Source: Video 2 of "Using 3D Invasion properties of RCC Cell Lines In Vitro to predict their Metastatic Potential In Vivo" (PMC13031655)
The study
The authors compare three human renal cell carcinoma lines, RCC7, 786-O and RCC10, in 2D culture, as 3D spheroids in a gel, and in chick embryo, zebrafish and mouse models.

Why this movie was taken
It is the RCC7 recording in a set of one movie per line from the 3D spheroid invasion assay. RCC7 cells carry functional VHL. Cells were coated with magnetic nanoparticles, seeded at 3000 per well and grown for 3 days into a spheroid, then embedded in a collagen I (3 mg/ml) and fibronectin (10 µg/ml) hydrogel under DMEM-F12. No inhibitor is mentioned for this movie. Single grey panel that looks like transmitted light, with no fluorescent marker; the methods give a CELLCYTE X with 4X imaging every hour. The printed clock runs from 00:00 to 119:00, read as hours:minutes (120 frames). Scale bar 100 µm.

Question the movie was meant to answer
How do the spheroid and its cells behave in the surrounding gel over about five days, and how do any cell movements look in extent, speed and direction?

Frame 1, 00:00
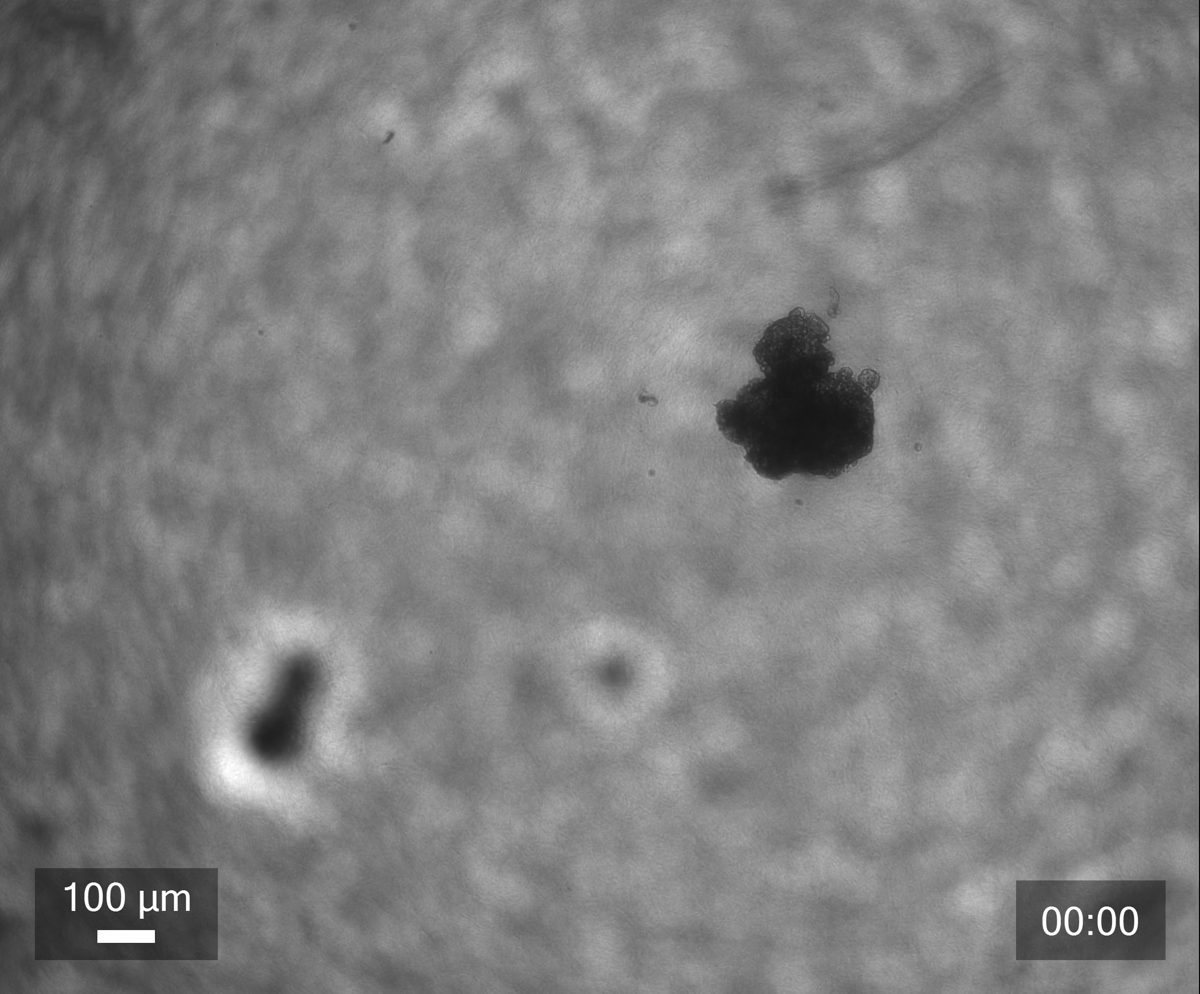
The RCC7 cells, renal carcinoma cells that keep functional VHL, start as a compact, non-invasive aggregate held together by cell-cell adhesion. The aggregate is about 280 µm across, with a smaller lobe joined to the main mass by a neck, so three days of culture have not fully rounded it into one sphere. It blocks light because the cells are densely packed and probably also because they carry iron-based magnetic particles. Single rounded cells can be made out only along the scalloped rim, and no protrusions or strands enter the gel. A few small bodies lie loose nearby, either shed cells or debris. Two haloed, out-of-focus objects sit far from the focal plane and may be droplets or debris; nothing shows that they are cells.

The surrounding collagen I and fibronectin offer ligands for integrins. In other carcinomas, cells leave a spheroid by extending actin-driven protrusions, gripping and pulling fibres, and squeezing through or digesting the matrix with metalloproteinases, either singly or as cohesive strands. Functional VHL lets cells degrade HIF-α when oxygen is available, and in other work its loss favours mesenchymal, invasive behaviour. That does not make RCC7 non-invasive. The experiment asks whether these cells stay cohesive, grow or disperse, and how far, how fast and in which direction they move.

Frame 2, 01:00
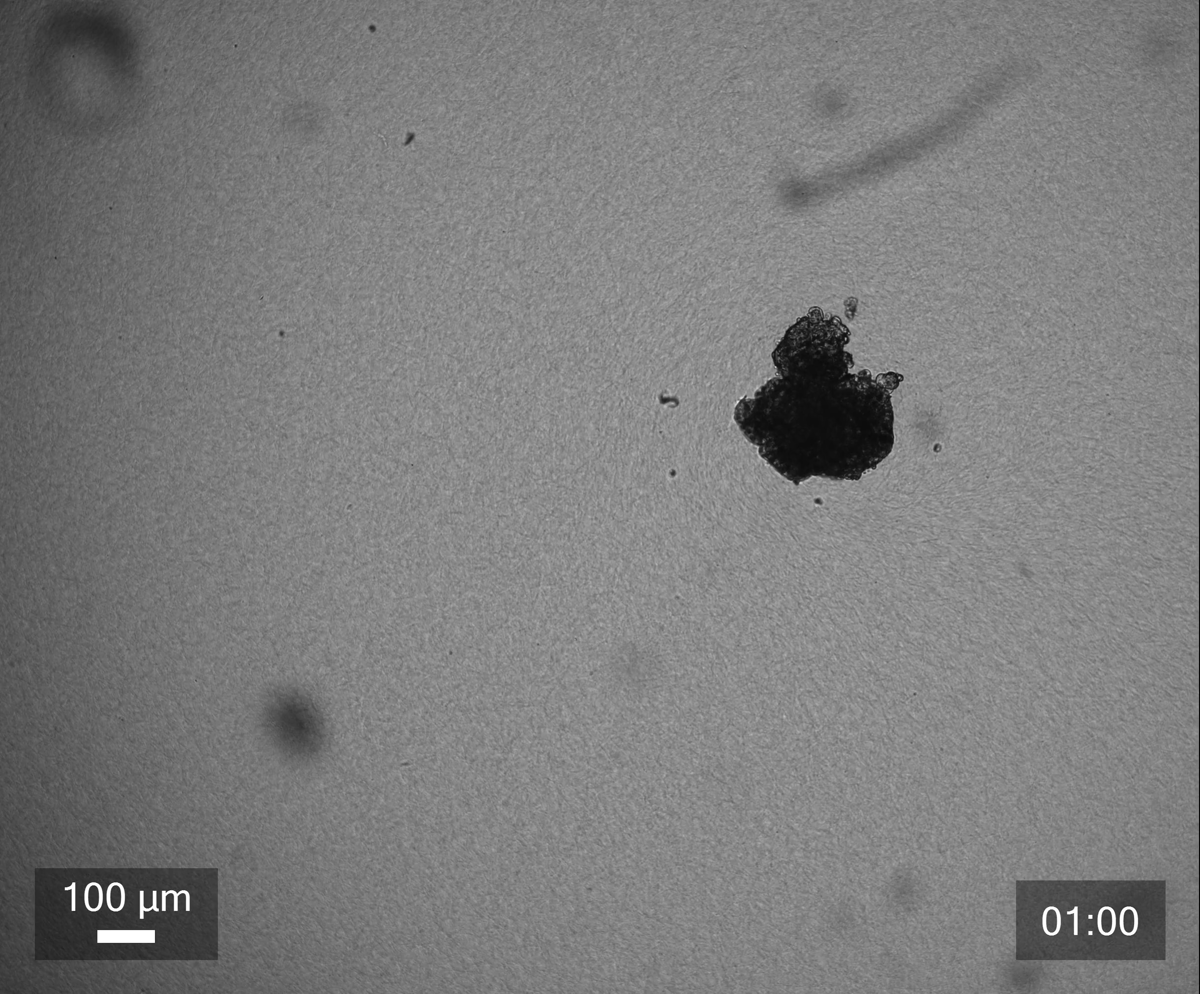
The RCC7 cells remain one cohesive aggregate and have not begun to invade after an hour. The main mass, neck and smaller lobe keep their proportions, so neither compaction nor growth is detectable, and the rim cells stay rounded without protrusions. Cells in other systems also need time to engage integrins and polarise after embedding. The aggregate lies about 30 µm from its earlier place, but the loose bodies and the surrounding gel texture moved by the same amount in the same direction, so the gel shifted as a whole and the cells did not migrate.

The fine fibrous texture around the aggregate is now clear. The same pattern, shifted with the gel, is already traceable at 00:00, so the cells probably had a collagen network to grip from the start; the first view was only obscured by uneven light and focus. The small body beside the upper lobe looks like one or two rounded, detached cells. The elongated out-of-focus object shifts much less than the gel and has lost its shape, so it lies outside the gel plane and is probably not cellular.

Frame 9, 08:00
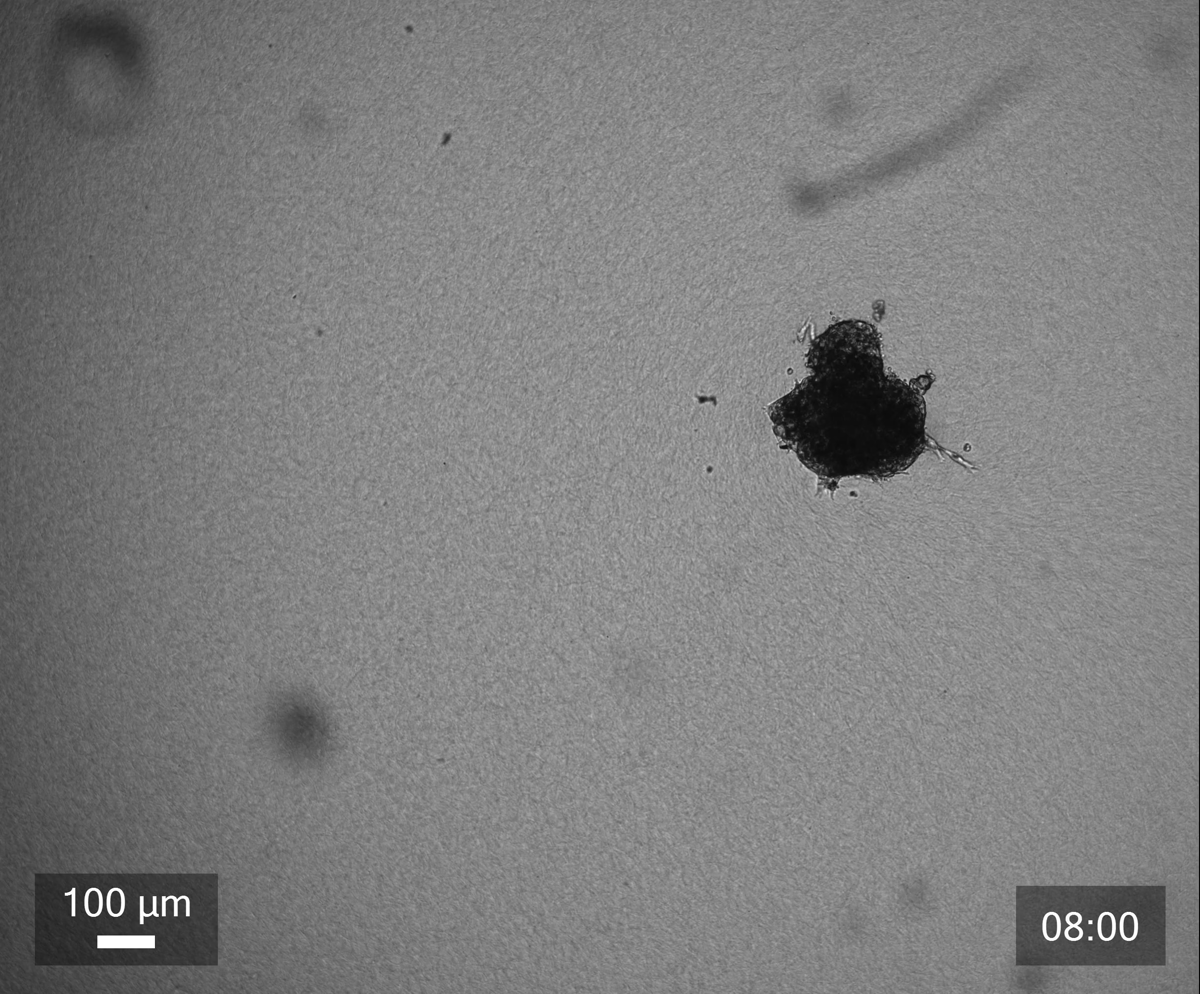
The RCC7 aggregate has started to invade, while the cells left behind pull together more tightly. Rim cells held still for about three hours; the first fine protrusions are seen at 04:00, at the neck and on the opposite flank from the later main strand. That strand is absent at 04:00, about 65 µm long at 06:00 and close to 100 µm at 08:00. Its slender, overlapping elements suggest a few elongated cells following one another, though long protrusions from one or two cells could look alike. Spindle-shaped cells also climb beside the upper lobe, and short protrusions appear underneath, so invasion starts at scattered sites.

The main mass keeps its width, but the aggregate shortens by about a tenth and its scalloped outline smooths. Adhesion and actomyosin tension probably drive this compaction. The gel is drawn in as well: nearby loose bodies have moved inward by some 5–10 µm, and the fibre texture out to about 500 µm by roughly 5 µm, relative to distant gel. Cells may already be pulling on collagen through integrins, though in glioblastoma spheroids tissue surface tension also helps draw collagen in before cells leave (PMC11069407). The larger shared shift is still drift.

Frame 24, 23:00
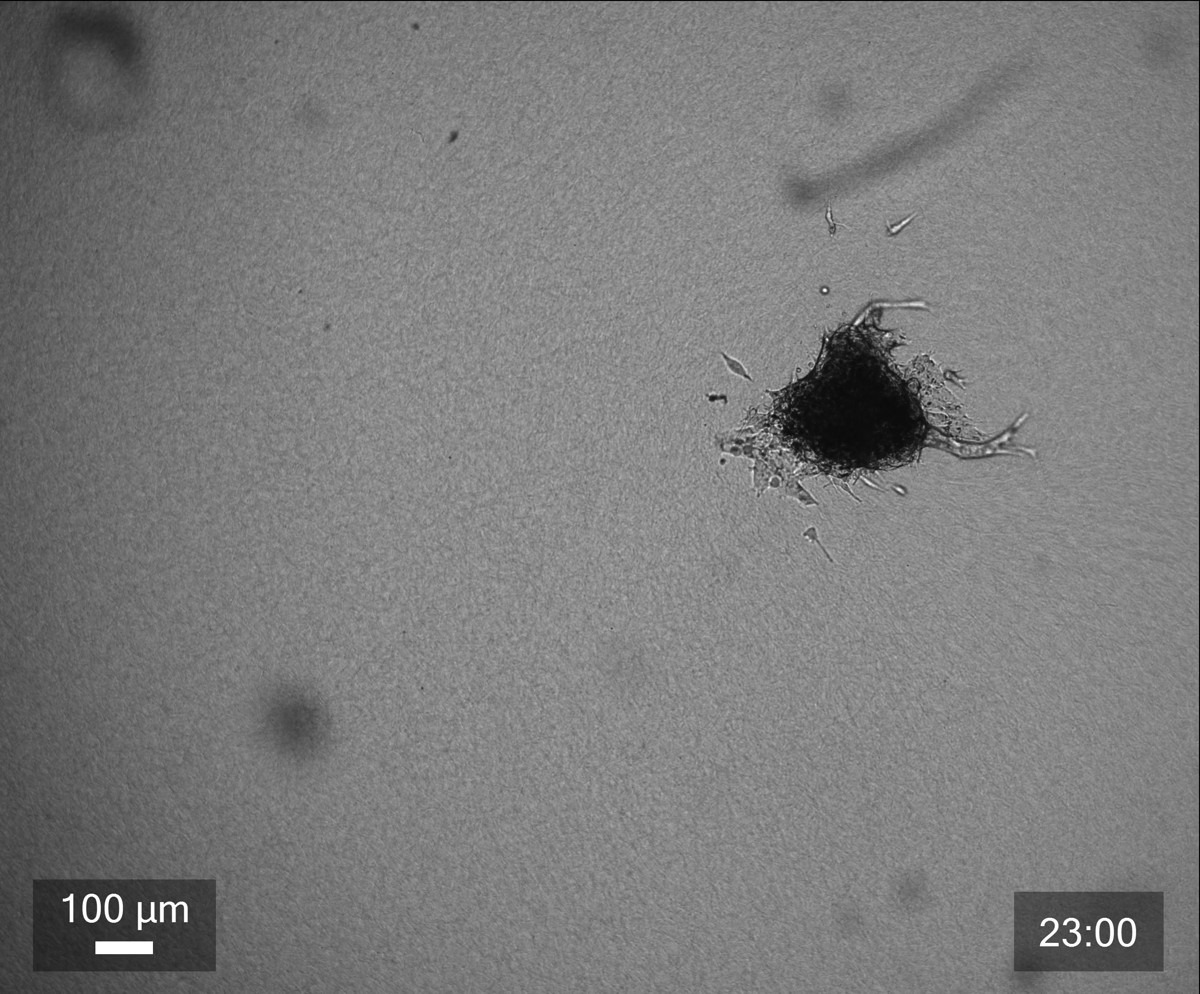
RCC7 invasion has spread around most of the rim and become mixed, with cohesive strands and freed single cells. The main strand lengthens mostly before 16:00, then stalls and fluctuates before reaching about 190 µm with a forked tip, so leading cells are probably testing different fibre paths. The upper lobe also sends out a strand, about 140 µm long. Spindle-shaped cells break away above this lobe from about 10:00. Two now lie some 170 µm out, having advanced roughly 10–15 µm/h with changing orientations, while others leave the left flank and underside. Their polarised, elongated shape fits integrin-based mesenchymal crawling, despite functional VHL.

From about 18:00, broader, granular cells fan out at the lower left, perhaps spreading along a stiff surface beneath the gel. The clump on the right flank sprouts protrusions, so it held living cells. Meanwhile the small lobe merges into the core, which shortens to about 250 µm through cell loss, compaction or both.

The cells are also contracting the gel. Its fibre texture has moved inward by about 15–20 µm at 200–300 µm from the aggregate's centre and hardly at all beyond 900 µm, as other tumour spheroids do when they pull on collagen (PMC7192581).

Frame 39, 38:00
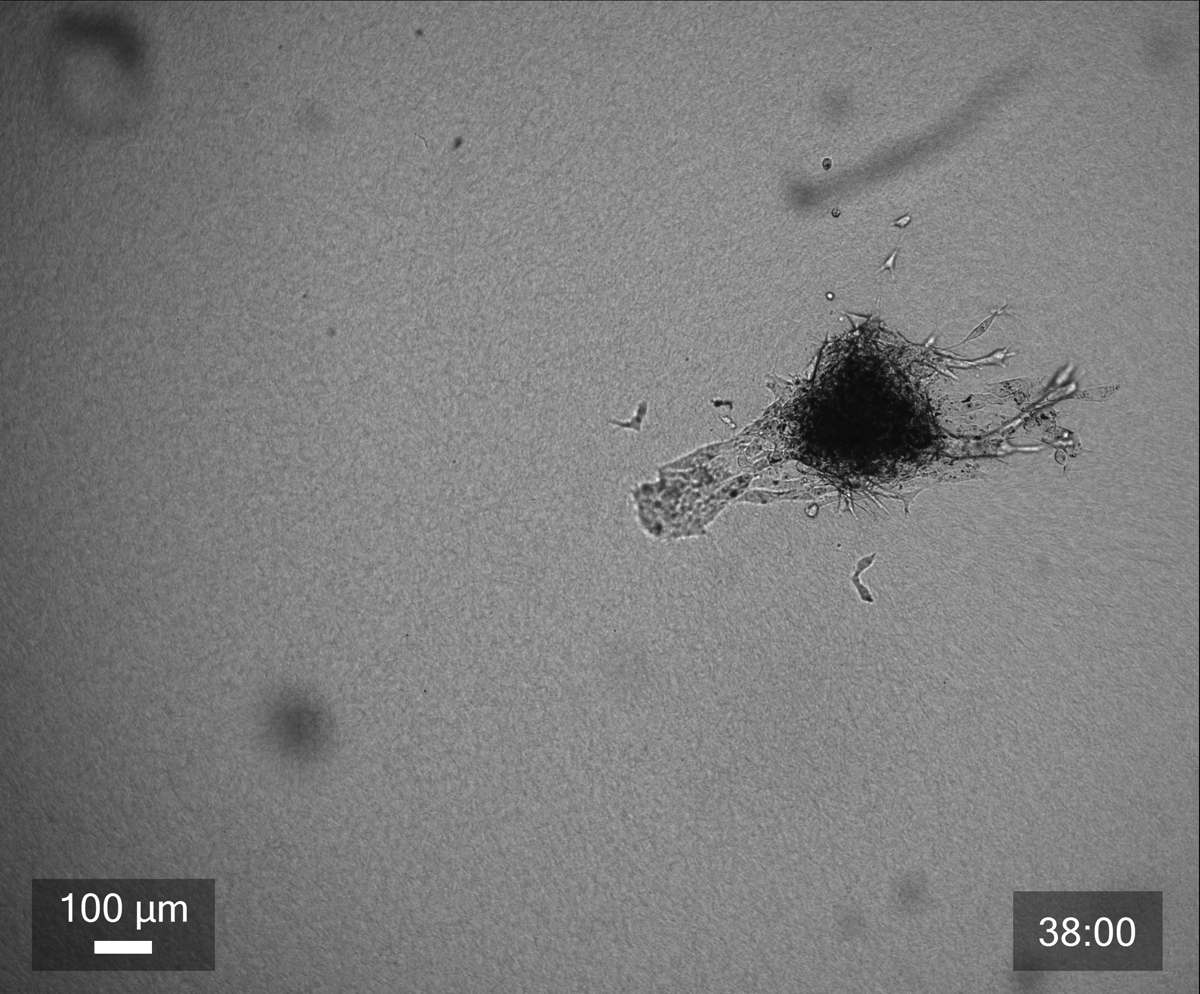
RCC7 cells now leave mainly from two opposite flanks, in two modes. On the lower left, the earlier fan of granular cells has become a cohesive sheet reaching about 290 µm from the core. Its front advances fast, roughly 25–30 µm/h until 28:00, then nearly stalls; afterwards more cells crowd in behind and the tip blunts into a broad lobe. Similar thin, spread cells fill the right flank from about 30:00, some reaching past the main strand. Their flatness again suggests crawling on a firm surface, whereas the thicker strands probably thread through fibres. Gel movement is uneven in the same way: relative to distant gel, fibres right of the core have been pulled in by about 30 µm and those above and below by 15–20 µm, but those around the lower-left path by only about 5 µm.

The main strand extends to about 265 µm and keeps its fork. The upper strand was less stable: it shortens by 25:00, lengthens again by 29:00, then loses its leading cell at 30:00 and is reduced to a stub. A free cell on the left rounds up at 26:00, then crawls some 200 µm, mostly after 30:00, ending V-shaped; it may have divided. Two far upper bodies end small and rounded, perhaps stalled or dying. The core thins at its edges, consistent with cells leaving.

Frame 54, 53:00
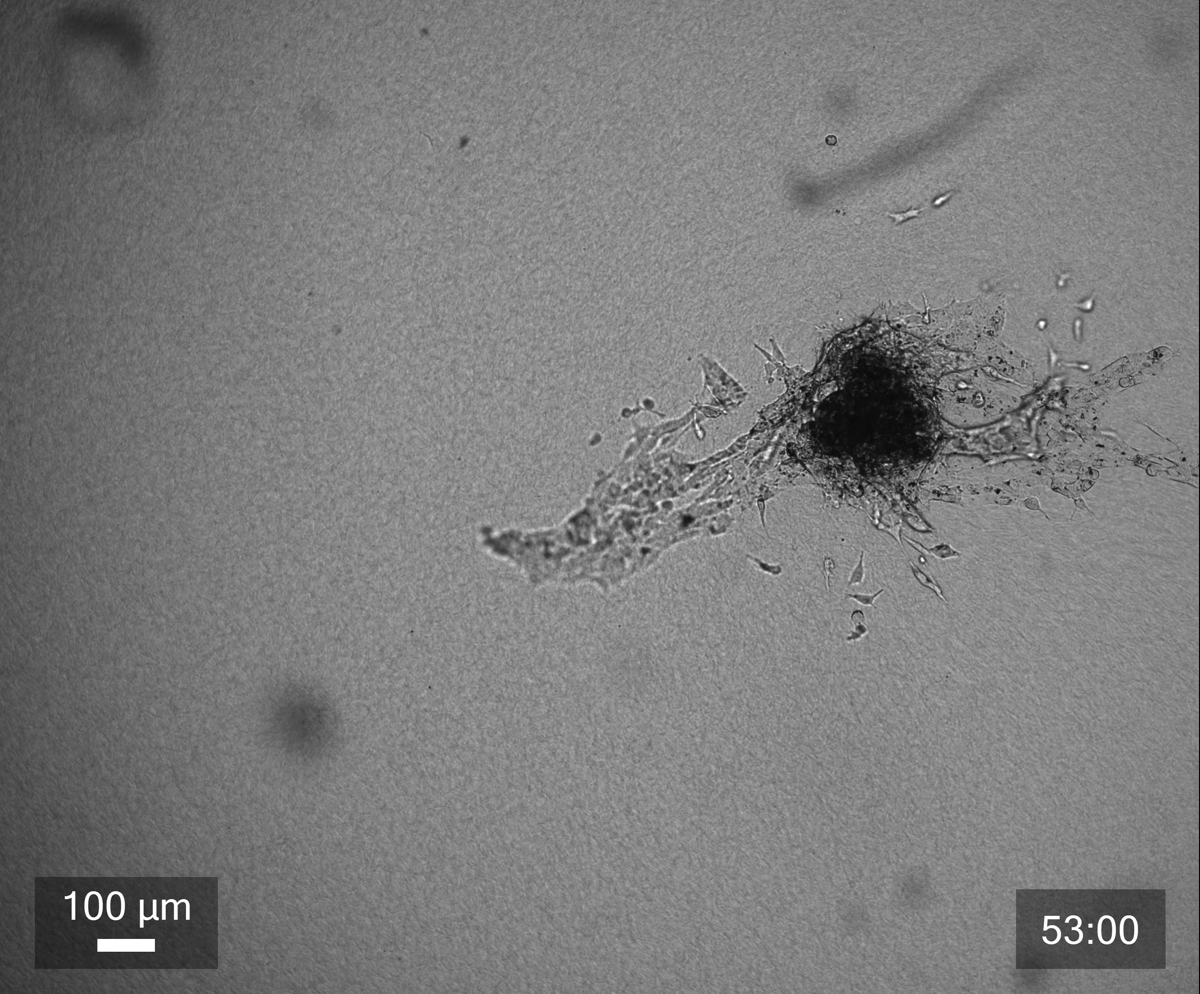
RCC7 invasion becomes faster and more strongly polarised along the two flanks. The lower-left sheet, stalled at 38:00, resumes after 40:00: its front peaks at roughly 25–35 µm/h between 43:00 and 48:00, slows to about 10, and ends near 600 µm from the core. Its blunt tip sharpens to a point and gaps open behind, leaving cell cords to the core, so cells at the front probably pull ahead faster than followers can fill in. The right-flank sheet also advances and reaches the edge of the field, while the main strand thickens rather than lengthens, its forked tip giving way to scattered single cells.

Beneath the core, protrusions elongate until about 46:00, then spindle cells come free. Two free cells that met end to end there at 38:00 give rounded pairs at 40:00 and 43:00 and are four separate cells by 48:00. A spindle cell above the core rounds up and becomes a bright doublet at 51:00. These are probably divisions, so proliferation may help feed the spread. The V-shaped body on the left parts at 39:00 into one rounded and one spindle cell, as expected if it had divided.

The dense core shrinks further. One far upper body I called stalled or dying extended processes and moved about 35 µm outward, so it is probably alive.

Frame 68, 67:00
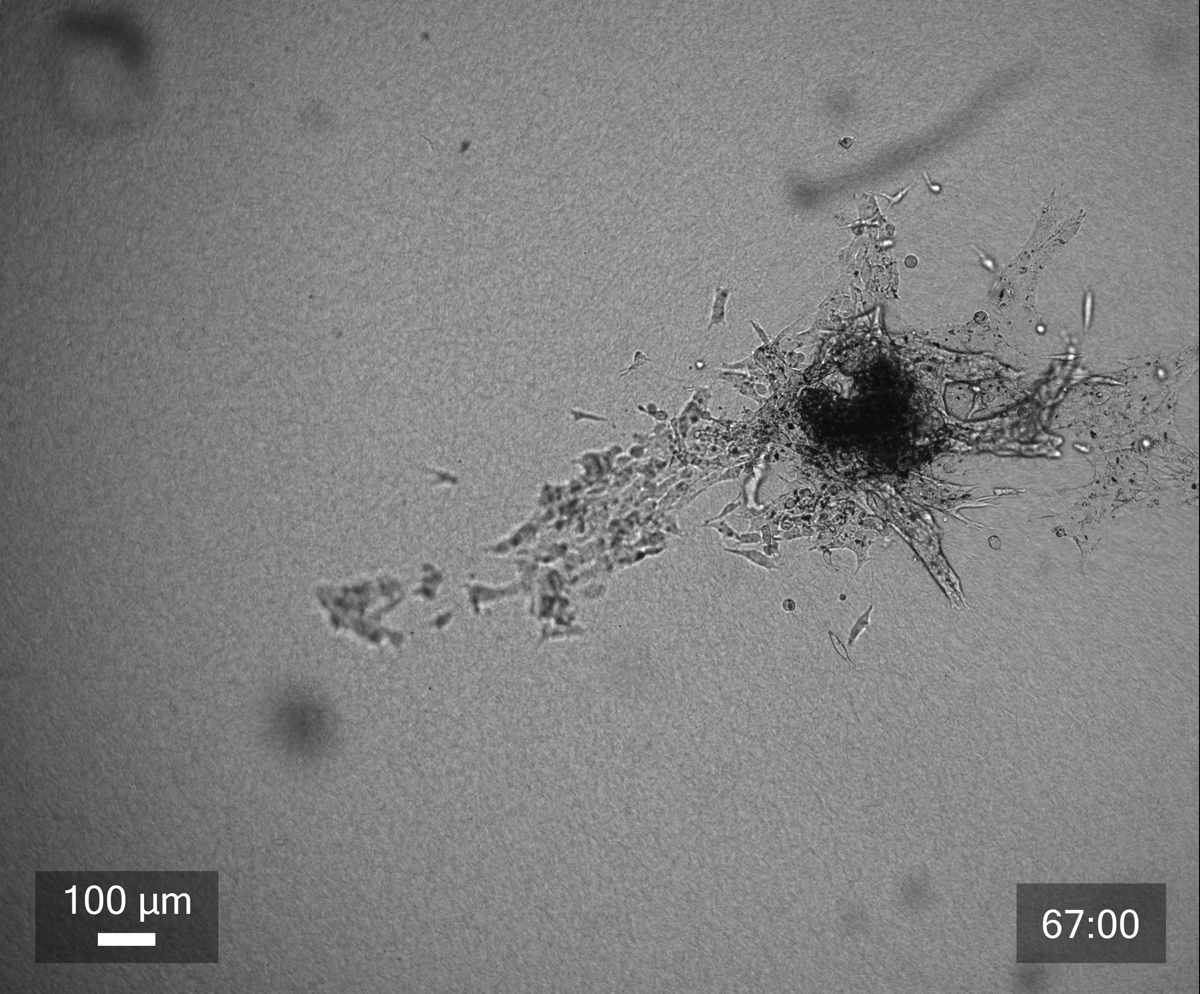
RCC7 invasion becomes less cohesive at its far front while new collective outgrowths leave the core. The lower-left sheet advances in bursts: it pauses until 55:00, jumps at about 50 µm/h until 58:00, slows, then surges again after 65:00, reaching roughly 900 µm from the core. Its leading cells break off as a small cluster, and the sheet behind them loosens into separate cells. Cell-cell contacts there probably give way when leaders pull faster than followers move. The sheet's link to the core thins by 58:00, then fresh cells crowd into it, so the core still feeds this flank.

From about 58:00 a thin sheet climbs from the upper rim to about 220 µm, approaching the earlier free cells, and a thick multicellular strand below reaches about 240 µm. Invasion is thus less strictly two-sided. Above the core, the cell that formed a doublet at 51:00 spreads as one body and parts into two spindle cells by 57:00, which makes division the best reading. A gap widens inside the dense core, leaving it C-shaped, which fits cells departing or tension pulling it open, though cell death cannot be excluded.

